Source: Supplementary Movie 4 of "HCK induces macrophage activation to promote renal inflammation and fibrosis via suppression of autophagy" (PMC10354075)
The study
The authors ask what the kinase HCK does in macrophages and in kidney inflammation and fibrosis, using cultured macrophages and mouse kidney injury models, with HCK knockout or inhibitors.

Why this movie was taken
It is one of four wild-type control movies (1-4) of a 3D random migration assay; the others show HCK-knockout (5-8) and dasatinib-treated (9-12) cells. Mouse bone marrow-derived macrophages are embedded in Matrigel in a glass-bottom chamber. Single panel, no fluorescent marker described; images are projected Z stacks (30 µm steps, 1500-2000 µm above the glass), converted to 8-bit and thresholded. Overlays come from TrackMate in ImageJ: each circle marks one detected cell, and coloured lines appear to be cell tracks; the meaning of individual colours is not given. Images were taken every 3 min for 10 h and the first 15 were removed, which fits the 185 frames here. No clock or scale bar is visible. The grainy bands and large dark objects are not identified.

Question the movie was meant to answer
How do individual wild-type macrophages move through a 3D matrix over several hours, and how fast?

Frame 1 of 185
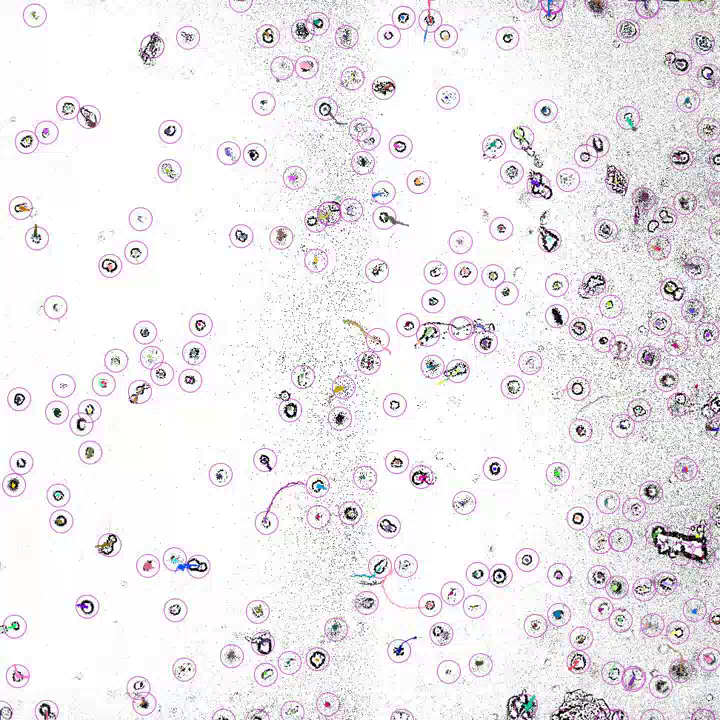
Wild-type bone marrow-derived macrophages sit suspended in Matrigel, a laminin- and collagen IV-rich gel whose pores are generally smaller than a cell. To move, a macrophage must either squeeze through by actomyosin contraction, staying rounded, or elongate, grip the matrix through integrins and open a path with podosomes and proteases. In other work, HCK, a Src-family kinase, supports podosome organisation and this second, mesenchymal mode, and HCK-deficient macrophages lose mesenchymal but not amoeboid migration (PMC4594015). With no attractant gradient described, the assay probes intrinsic motility, giving the baseline for judging HCK loss or dasatinib, which inhibits many kinases besides HCK.

Most macrophages now are single and compact, with round outlines, as expected of cells held on all sides by gel and not strongly polarised. A minority are elongated, lobed or paired, so shape already varies within one genotype. One seems to bear a long, thin process reaching toward neighbours, although a strand in the gel would look the same. The cells lie at different depths, so neighbours in the projection need not touch.

Tracks are already drawn at this first frame, so they probably show whole paths, including later movement. If so, most cells will stay nearly in place while a few travel several cell diameters along curved routes. One frame cannot confirm that, or show speed.

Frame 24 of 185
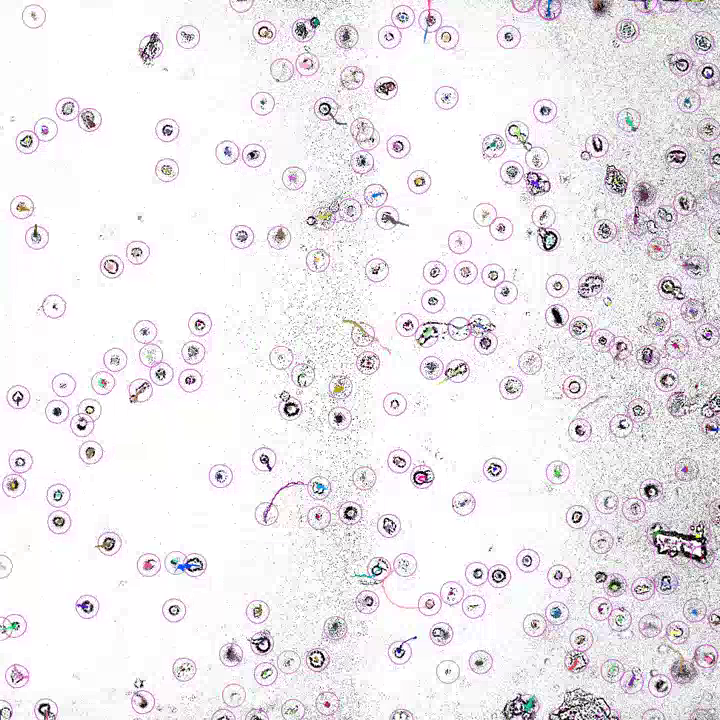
Over these 69 minutes most macrophages stay where they were, changing outline slightly, so embedded wild-type cells are not all migrating at once. The gel probably confines them, and many may lack a stable front and rear, so their actin and contractile activity produces little net movement.

A few cells do advance. One near the middle of the field moves about one round-cell diameter along its drawn, diagonal path, most of it in one burst, and the cell at the foot of the long curved track has gone about three quarters of a diameter. Such slow progress would fit a cell that must grip and open the matrix, but squeezing in short bursts is also possible, and neither podosomes nor proteolysis is visible here.

The long, thin line beside the paired cells does not change, so if it is a process it carries no movement. One angular cell becomes rounder, probably as a protrusion withdraws. The tracks have not lengthened, supporting the earlier reading that they show whole paths. Circles that come and go around faint cells reflect detection, not arrivals or deaths.

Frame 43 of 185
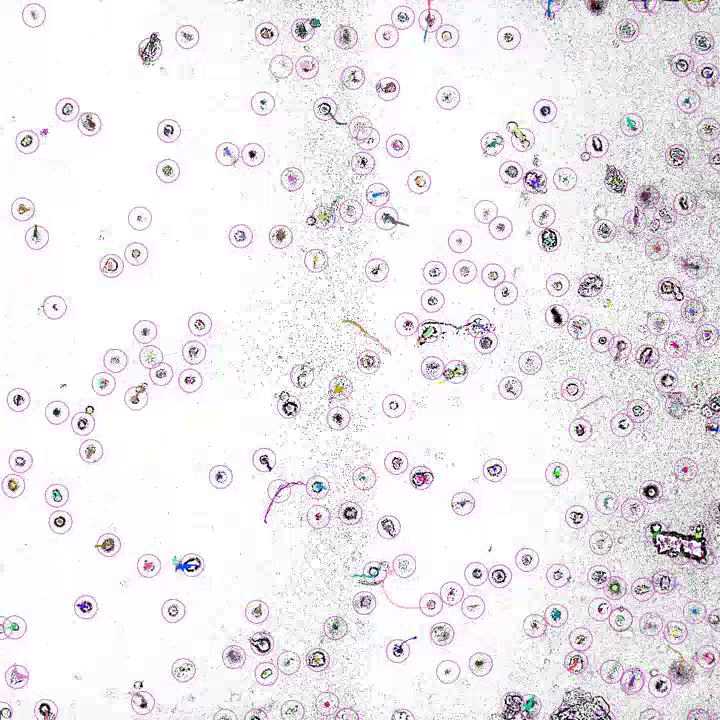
Travel stays confined to a few macrophages, but one of them has picked up pace. Over these 57 minutes the cell on the long curved path advances about two round-cell diameters and rounds part of the bend, having covered about three quarters of a diameter in the previous 69 minutes. Such uneven progress fits a cell that alternates between being held by the gel and finding or making a passable route. Polarity may also have become more stable, but its faint outline does not show whether it squeezes or digests its way. Several cells sitting at the ends of other drawn tracks have barely moved, so wild-type cells probably differ in when they move as well as in how far.

Shape changes occur without matching displacement: in the crowded region, one compact cell becomes spindle-like and another takes on a two-lobed outline, probably through actin-driven protrusion and contraction. The long, thin line still spans the same gap without any shift, which fits either a process anchored at both ends or an inert strand in the gel.

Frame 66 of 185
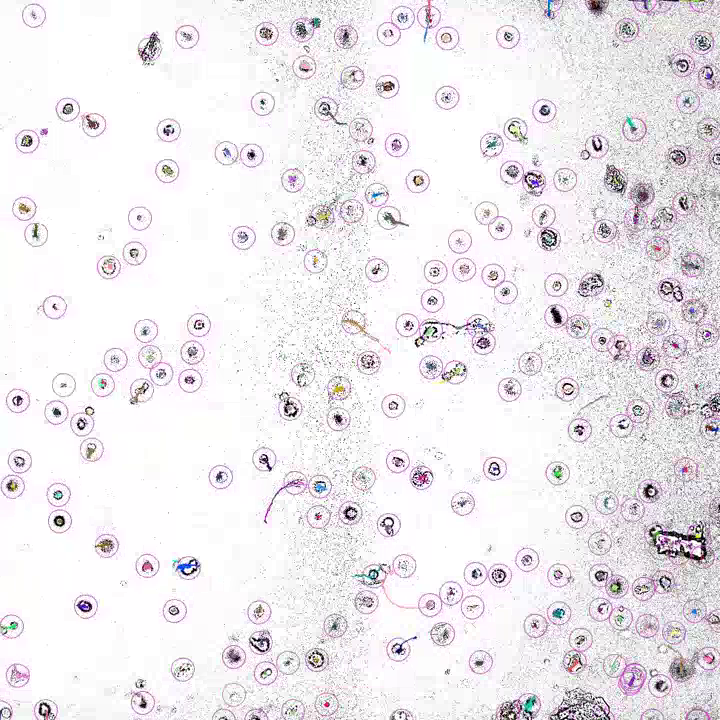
The long-track macrophage keeps its direction but slows. Over 69 minutes it covers about one and a half round-cell diameters along the bend, a little over half its previous rate, and nears an almost stationary neighbour. Holding its heading suggests that its front-rear polarity persists, or that the gel gives it one easy route; attraction to the neighbour cannot be inferred from a single approach. On the diagonal path near the middle, a faint cell also creeps on by about one diameter, so slow, directed movement is not unique to one cell.

Most other cells remain in place yet still change shape. The spindle-like cell I described in the crowded region switches between compact and elongated, so that change was reversible, not a lasting switch to elongated migration. Probably actin-driven protrusions extend and retract without enough traction or space to move the body, although rotation or a change in depth could also alter its projected outline. The two-lobed cell keeps that form without clearly separating, so it could be one deforming cell, two touching cells or a division.

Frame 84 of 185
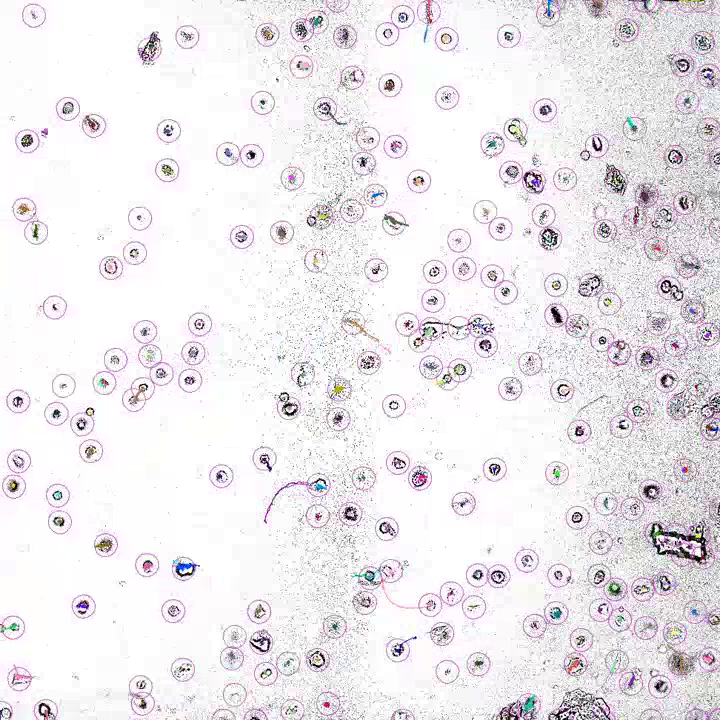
The long-track macrophage has reached the edge of its neighbour, or at least overlaps it in projection. It was the better part of a cell diameter away 54 minutes ago; now only one outline can be made out there, at the end of the drawn path. The mover may be touching the neighbour, passing at another depth or simply fading from view. Losing its separate outline is no evidence of fusion or engulfment, and it need not mean a burst of speed.

Another macrophage, above the middle of the field, advances about half a diameter and stretches along its own path. That alignment fits traction behind a leading protrusion better than rounded squeezing, though adhesions remain unseen. Just below the long process, a two-lobed form resolves into two compact, adjoining bodies; two cells shifting apart is as plausible as late division, since no mitotic stage is visible.

The process still holds and most cells stay put, so confined shape change remains the common wild-type behaviour here.

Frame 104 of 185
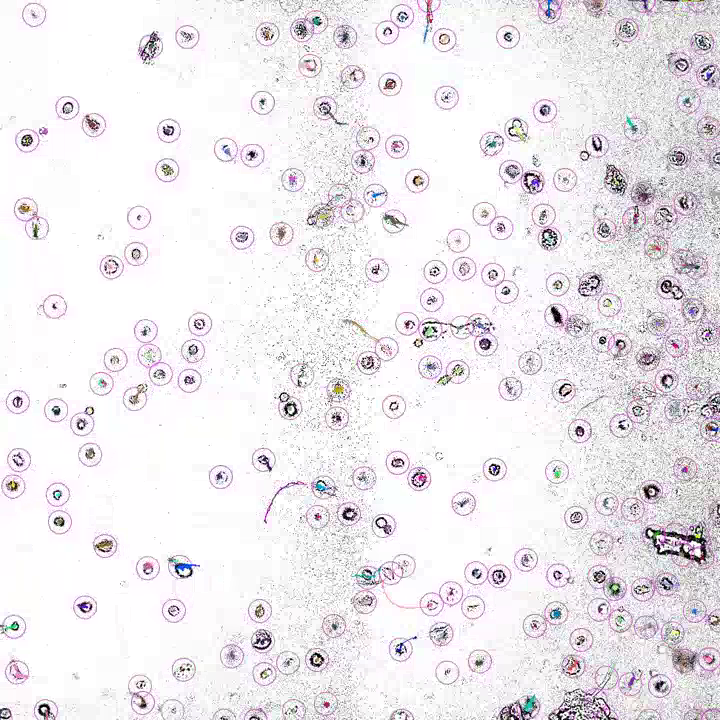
Three macrophages migrate in this hour while most stay confined. On the diagonal path near the middle, a faint cell that had reached one end turns round and runs about three and a half round-cell diameters to the other, part of it in a burst of roughly two diameters within 20 minutes. Only one outline appears along the path and it is caught at intermediate positions, so this is probably one cell reversing its polarity, not two cells detected in turn.

The long-track macrophage probably has not stopped either. From about ten minutes before midway through the hour an elongated outline emerges on the far side of its neighbour, whose own ring stays intact, so the mover is most likely sliding past at another depth; identity is inferred because the two overlapped. Near the cells to the right, a broad, faint macrophage with drawn-out strands comes into view and starts toward the middle of the field, either released from a cluster or rising from another depth.

Elsewhere cells only deform. Below the long, thin line, the smaller of the two adjoining bodies becomes angular and keeps a narrow link to its round partner, which fits either two cells in contact or one cell with two lobes. A cell above the crowded region becomes three-lobed, probably through cortical actin and myosin reshaping a body the gel still holds.

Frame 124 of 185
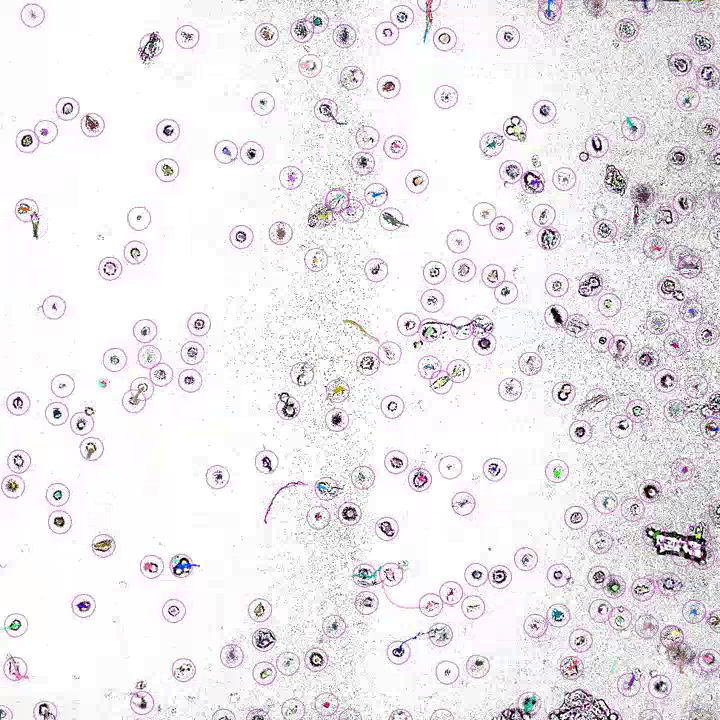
One elongated macrophage makes a clear run. The faint, broad cell that appeared near the cells to the right advances about three round-cell diameters in 54 minutes, narrowing from several drawn-out strands into a compact spindle beside an oval cell. Its whole body is displaced, so this is migration with the rear drawn in behind, not a stationary cell pulling in its extensions. It is followed at most steps, at roughly three and a half diameters an hour; a podosome-based grip could drive it, but so could an existing gap in the gel.

The oval macrophage next to it constricts into a figure-eight within about 12 minutes and holds two rounded lobes, each smaller than the original cell, for the remaining 36. Division with late cytokinesis fits the speed and the equal, smooth lobes; squeezing through a narrow gap or a large bleb remains possible, since no chromosomes are visible.

Beyond the long-track cell's neighbour, the elongated outline stretches further outward without leaving, and the diagonal-path cell rests at the end it ran to, so runs are followed by pauses. Near the lower edge, a cell extends a thin line toward a compact neighbour, perhaps a new process; part of it is a drawn path, so contact is uncertain.

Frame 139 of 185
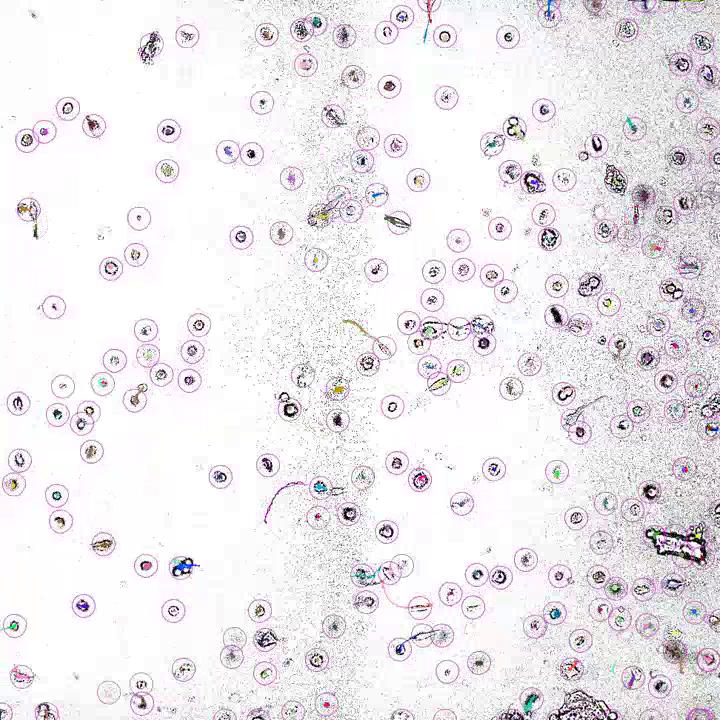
Elongated macrophages produce the clearest movement in these 45 minutes, while most neighbours stay confined. The spindle beside the figure-eight continues the run I described: its body moves about two more round-cell diameters in 24 minutes, its front broadening as it comes down to a round neighbour, where it stops. It tapers behind, as expected if the rear is released more slowly than the front advances, but its drawn path runs along the same line, so I cannot say how far a tail really reaches.

Two other cells begin to move. In the upper middle, a compact macrophage elongates and shifts most of a diameter along its drawn path; the thin line ahead of it is that path, not a gripping process. In the lower middle, a compact cell becomes spindle-shaped and creeps nearly one diameter along its curved path. In both, elongation accompanies displacement, which favours elongated traction over rounded squeezing, without showing adhesions or proteolysis.

The figure-eight has not separated. Beside the long-track cell's neighbour, an outline is again separately visible on the far side, supporting passage at another depth rather than fusion. The diagonal-path cell stays at its far end.

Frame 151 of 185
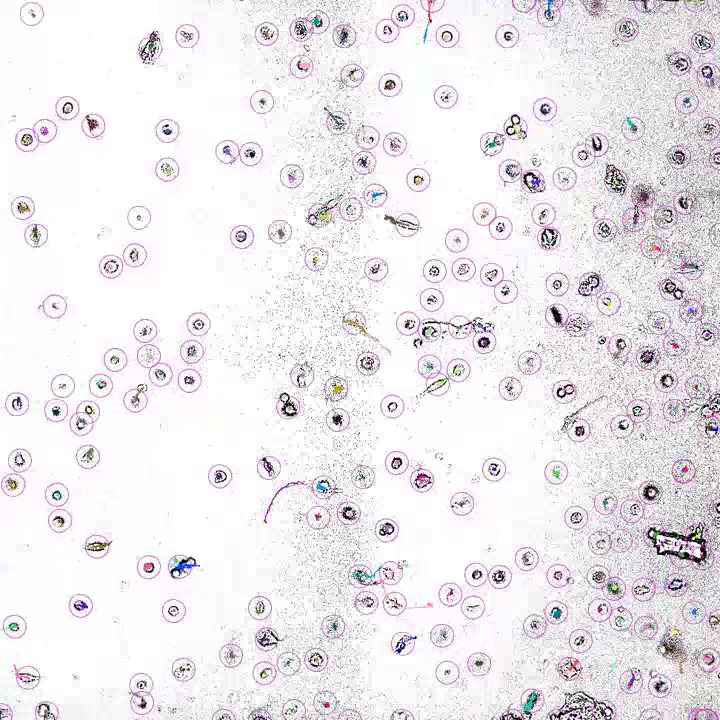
Two elongated macrophages run, at different tempos. The spindle-shaped cell in the lower middle, which had only crept before, covers about two round-cell diameters along its curved path in 36 minutes, staying drawn out along its direction of travel. The cell on the diagonal path leaves the end where it had rested for about two hours and recoils more than two diameters within about nine minutes, then continues more slowly back up the same path. It is caught between the two ends, so this is a real reversal and not detection jumping. So abrupt a start suggests that a stretched rear let go, or that the route was already open.

Near the lower edge, the thin link between two cells leaves its upper neighbour within about three minutes, and the lower cell is left with a short extension on that side while the neighbour stays put. That supports a real process, probably released and pulled back by actomyosin, although thresholding may have hidden a thin remnant.

In the upper middle, two macrophages each shift most of a diameter along their own axes. The figure-eight persists and most cells stay confined, so the runs remain the work of a few cells.

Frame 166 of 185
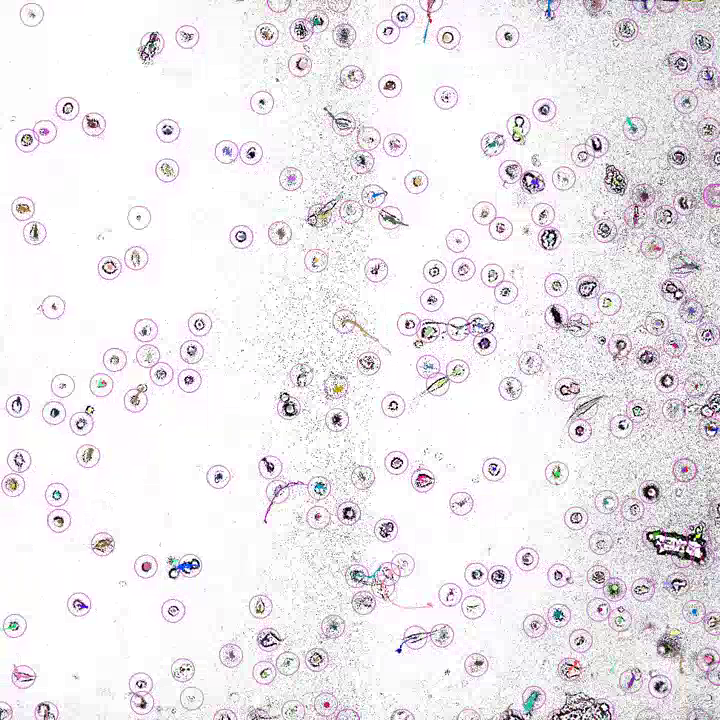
Several elongated macrophages now reverse along the routes they came by. The long-track cell reappears on the near side of its neighbour and travels back around the bend, about two round-cell diameters in the 27 minutes for which it stands clear, roughly twice its best outward rate. Faster return is expected if the outward trip left an open channel, although an existing gap in the gel would serve too, and identity rests on the overlap before it. The spindle beside the figure-eight retreats from the round neighbour it had reached, its bulk shifting back along its earlier path, so its broad end was not a lasting front. In the upper middle, a macrophage gives back one and a half diameters of its recent advance.

The sustained migrator in the lower middle rounds the bend in its path, advancing a little over one and a half diameters, less than in the previous interval per unit time, and now overlaps neighbours in projection. Nearby, the cell whose link had retracted stretches toward the same neighbour again; its body follows within minutes, moving more than one diameter and vacating its old place.

The figure-eight changes at last: one lobe stays round while the other spreads and loses its smooth edge, as a daughter cell would when it re-adheres after division.

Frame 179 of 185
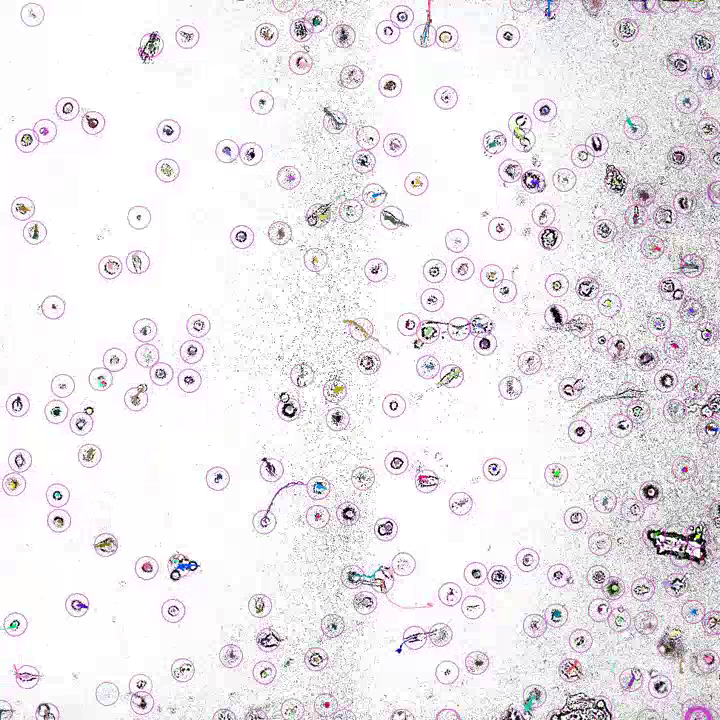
The spindle beside the figure-eight now commits to the direction its bulk had begun to shift. Its body, not only its front, moves about three round-cell diameters back along the route it came by in about 36 minutes, away from the neighbour it left. The fixed line behind it is largely its drawn path, so a long trailing strand cannot be claimed. This strengthens the case for reversed polarity and for elongated movement that is easier along a route already used.

The long-track macrophage completes its return. It is followed step by step down the curve, about two and a half diameters in some 30 minutes, and then rounds up at the foot of the track where it began, which shows how readily elongated and compact states interchange. The cell on the diagonal path also turns again and moves about one and a half diameters back from its upper end.

Just below the long, thin line, an elongated macrophage thins its tail and gathers its bulk onto its round partner, until one outline remains. One cell pulling two lobes together fits at least as well as two cells overlapping in projection.

The two lobes of the figure-eight now appear as a round cell and a separate, spreading one, which favours completed division. Most cells remain confined.

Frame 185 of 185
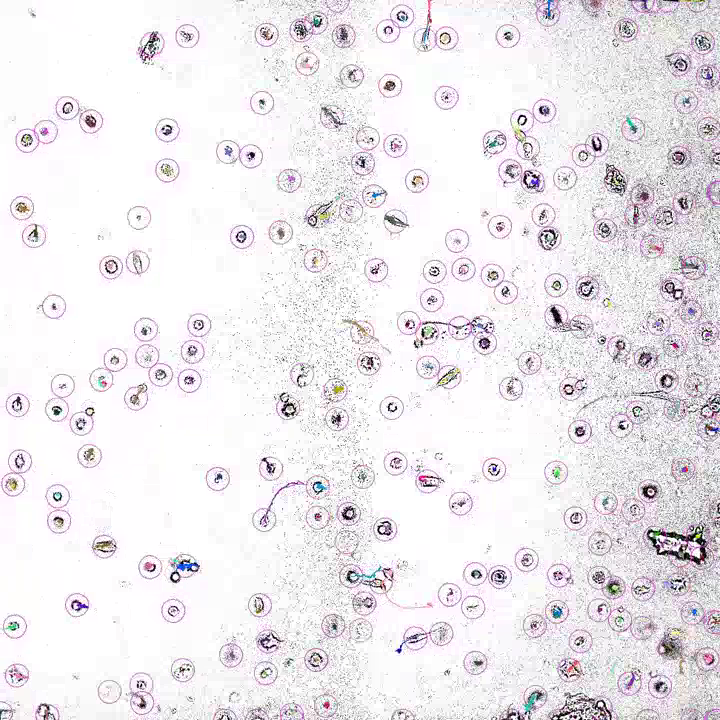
The spindle beside the figure-eight is still migrating in its reversed direction as the movie ends. In 18 minutes its front advances more than two round-cell diameters and its body follows by more than one, so it lengthens while it travels and comes back close to the cells it first set out from. Protrusion and traction probably outrun rear release for the moment, and a route it has already used may ease its passage. The line left behind is its drawn path, so it says nothing about a tail. Its thin body is detected only intermittently, so the tracks may under-represent the most mobile cells.

The figure-eight ends as a compact cell beside a separate, spread one. That makes division likely, although without a nuclear marker it is not proven. The sustained migrator in the lower middle makes no clear further advance, the returned long-track cell stays at its starting point, and most other macrophages remain confined.

Over the whole movie, wild-type motility is strongly uneven: a few elongated cells alternate pauses, runs and reversals, often along the same route, among many that only deform. This favours traction-based movement in those few, but HCK's role, podosomes and proteolysis cannot be judged from this control alone.

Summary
Wild-type macrophages embedded in Matrigel must deform, grip the matrix or find passable routes to move. Most stay confined for the whole 9.2 h shown, changing outline with little displacement. A few travel and turn back. The long-track macrophage advances about three quarters of a round-cell diameter by 69 min, about two in the next 57 min and one and a half in the 69 min after that, overlaps its neighbour by about 249 min, and probably passes to its far side. From about 465 min it returns along the same curve and is round again at the foot by about 525 min. A cell on a diagonal path shuttles between the two ends of its route several times.

Movement by elongated cells becomes commoner late. A spindle in the lower middle runs about two diameters between 414 and 450 min, then slows. Another appears near the right-hand cells at about 290 min, reaches a round neighbour by about 400 min, leaves it after 480 min and is still retracing its route at 552 min. Protrusion, traction and delayed rear release, presumably driven by actin and myosin, explain these runs best. Adhesions, podosomes and matrix digestion are not visible.

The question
The movie answers this partly. It shows how cells move: most barely migrate, while a few elongated cells alternate pauses, runs and reversals. Of about 195 cells that could be followed for most of the movie, half end within about 0.2 round-cell diameter of where they began, nine in ten within about 0.7, and only about 7% ever stray more than one diameter. Runs are much faster: about two diameters per hour for the long-track cell going out and four to five coming back (frames 157-177), about four for the spindle's body (frames 106-132), and over two diameters in about 9 min for the diagonal-path cell (frames 142-145). Without a scale bar I cannot give µm/min. Projection hides movement in depth, and faint elongated cells are detected intermittently, so whole-population figures understate them. The same crude count gives about 12% in wild-type movie 1 and 9% in knockout movie 5, so single movies do not separate the genotypes; HCK's role needs all the knockout and dasatinib movies.

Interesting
1. Movement may increase with time. Cells displaced by more than half a diameter within about 90 min number three or four in each of the first four sixths of the movie and ten or eleven in each of the last two. Cells may gradually adapt to or loosen the gel. Low to moderate confidence, because wild-type movie 1 shows no steady rise: repeat across replicates in 3D, with and without protease inhibitors.

2. Macrophages may reuse routes. The long-track cell, the diagonal-path cell and the spindle beside the figure-eight all retrace their paths, and the long-track cell is about twice as fast on its return. They could have left an open tunnel or followed an existing gap. Moderate confidence, because identity was lost where cells overlapped: label cells sparsely and image fluorescent matrix or dye-quenched collagen IV.

3. Some cells may be dividing. A round cell becomes oval, constricts to a figure-eight within about 12 min (frames 108-112), and by frames 176-185 appears as a round cell beside a separate, spreading one. Proliferation would confound track counts. Moderate confidence here, but low for other lobed cells: the group above the crowded region already has several lobes at frame 1 and changes their number repeatedly, so lobing alone is not division. Use a histone reporter, membrane dye and EdU.

